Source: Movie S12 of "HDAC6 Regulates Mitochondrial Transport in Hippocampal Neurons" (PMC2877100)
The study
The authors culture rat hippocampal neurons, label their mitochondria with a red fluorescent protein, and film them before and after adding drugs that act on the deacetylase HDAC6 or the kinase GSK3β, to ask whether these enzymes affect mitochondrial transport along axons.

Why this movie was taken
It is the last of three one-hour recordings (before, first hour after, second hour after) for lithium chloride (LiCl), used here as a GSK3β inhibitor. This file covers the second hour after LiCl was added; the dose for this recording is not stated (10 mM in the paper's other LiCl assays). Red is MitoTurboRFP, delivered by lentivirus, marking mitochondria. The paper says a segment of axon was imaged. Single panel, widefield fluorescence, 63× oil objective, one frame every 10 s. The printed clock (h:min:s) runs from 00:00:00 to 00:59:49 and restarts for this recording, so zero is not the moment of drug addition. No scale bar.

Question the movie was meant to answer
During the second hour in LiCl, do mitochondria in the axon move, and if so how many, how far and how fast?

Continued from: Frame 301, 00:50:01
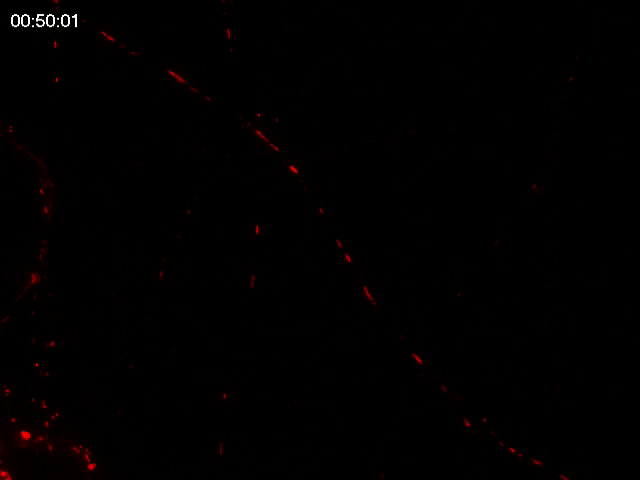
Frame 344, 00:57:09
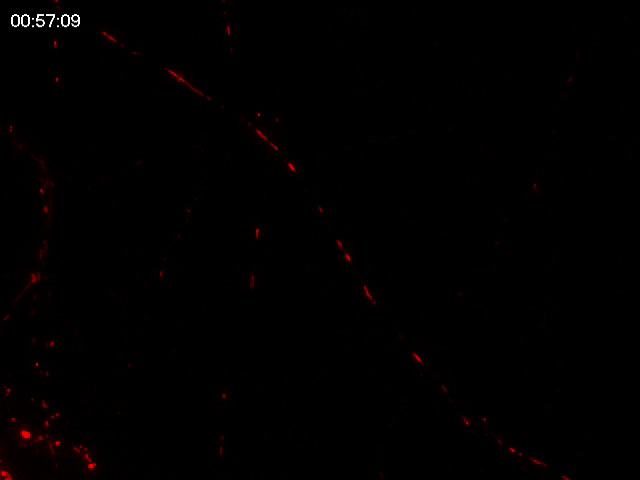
The axon thins its traffic to one main run, then picks up again. The mitochondrion just below the middle cluster at 50:01 is the extra dot above the pair at 51:09, passes the pair by about 51:40 and the long rod below by 52:30. It reaches the next long rod around 53:40, rests there for half a minute, then passes the last docked rod before the lower bend by 55:40. It ends at a docked rod near the lower end by about 57:00. That is close to twenty rod lengths in seven minutes, a moderate pace with one clear pause. Meanwhile the upper half shows no clear run until about 55:00.

Two mitochondria then come down it at very different speeds. A thin, very dim one leaves the second long rod at about 55:50, crosses the middle cluster and reaches the pair by 57:09. That is about eleven rod lengths in 80 seconds, the fastest run so far. A brighter one extends beyond the first long rod at 56:01 and is joined to the second by 57:09, about four rod lengths in 70 seconds. Fusion is not shown.

The middle cluster's gap stays narrow throughout. The separate neurite's mobilised rod shifts only slightly away from the diagonal axon, again without sustained transport.

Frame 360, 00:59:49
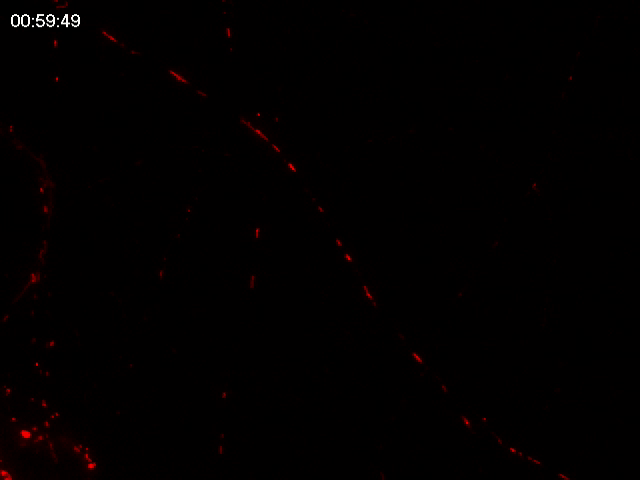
The axon closes the hour with two mitochondria on the main route. The nearer one moves in stop-and-go fashion, probably because its motors repeatedly disengage and re-engage. The material joined to the second long rod hardly advances until 57:39. It pulls free by 58:01, slides past the small docked dot by 58:31, slows until about 59:19, then meets the upper end of the middle cluster by 59:49. That is about three rod lengths in two minutes. The dot stays behind and the long rod returns to its former length, again favouring overlap over fusion.

The thin, fast one also pauses: it overlaps the long rod below the pair from about 57:30 to 58:20, stands clear at 58:40, and lengthens the last docked rod before the lower bend at 59:40, about eight rod lengths on. At the lower end, the cargo that had stopped on a docked rod pulls away by 58:40 and leaves that rod shorter.

Over this hour in LiCl, the axon therefore kept transporting a dim minority past mostly stationary mitochondria, predominantly one way but with several sustained runs in the opposite direction. This recording alone, without the soma's position, shows neither lithium's effect nor whether this traffic is anterograde or retrograde.

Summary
This axon keeps a mostly stationary population of mitochondria and moves a small, mostly dim minority past them, in LiCl and for the full hour. The lower rods and most of the middle cluster stay close to their original places from 00:00 to 59:49, probably anchored. Travellers run mainly one way, from the two longest rods toward the axon's lower end, as expected for motors on microtubules. At least five run the other way (about 01:50–04:30, 10:50–25:00 and 39:00–42:20), crossing the main stream without lasting stalls. Cargoes differ widely in pace: fast ones overtake the same slow one at 08:30 and near the pair at about 23:00. Each alternates runs and pauses, probably as motors detach and re-engage. Docked rods usually regain their length after a cargo passes, which favours overlap over fusion. The upper half is quiet at about 26:30–33:00 and again for several minutes after 50:30. A docked rod in a separate neurite jumps at 10:18 without starting a sustained run, while a bright mitochondrion runs through another neurite at 30:00–33:30.

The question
The movie answers it partly. Mitochondria do move: about thirteen clear travellers on the main route, roughly four more that are barely detectable, and about five opposite ones. Counts are approximate because identities blur at overlaps, and one opposite run may be a reversal. Several cross most or all of the visible axon, up to about 33 rod lengths, with the second long rod as the unit. Main-route cargoes cover roughly 1.5–8 rod lengths per minute when running, and far less when creeping through the middle cluster; the two best-tracked opposite ones cover about 2.5. The best sequences are 08:30–10:18, 20:48–22:38, 34:30–37:39, 43:49–45:31 and 55:50–57:09; 39:09–42:20 shows an opposite run. Without a scale bar I cannot give micrometres per second. The files deposited as the before and first-hour recordings contain identical frames, so only one comparison hour exists and its identity is uncertain. It shows this same axon with fewer clear runs, again in both directions, but softer focus could hide dim cargo. This gives no evidence that LiCl stopped transport, and cannot show that it changed it. In other neurons, lowering GSK3β activity increased mitochondrial pausing [PMC3215736]. The soma's position is also missing, so anterograde and retrograde stay unassigned.

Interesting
1. Travellers in the axon are mostly dimmer and thinner than docked mitochondria, and the fastest run (55:50–57:09) is by one of the dimmest. They may be smaller or newer, though blur during exposure would also dim them. The difference is fairly sure, its cause is not. Test: short exposures, with size and membrane potential measured before and after runs.

2. Two docked bodies below the pair are separate at 23:48 but form one continuous rod from about 25:08 to 59:49, after a slow cargo stalled there. Unlike the transient overlaps, this could be fusion, or lasting contact or a retained cargo. Confidence is low to moderate. Test: photoactivate matrix GFP in one body and look for spread, with and without Mfn1/2 knockdown.

3. Opposing mitochondria pass each other on one thin axon without lasting stalls (for example 15:00 and 41:30), and fast ones overtake slow ones. Separate microtubule tracks within the axon would explain this. The crossings are fairly sure, the cause is a guess. Test: super-resolution imaging of microtubules with two-colour tracking of the crossing cargoes.

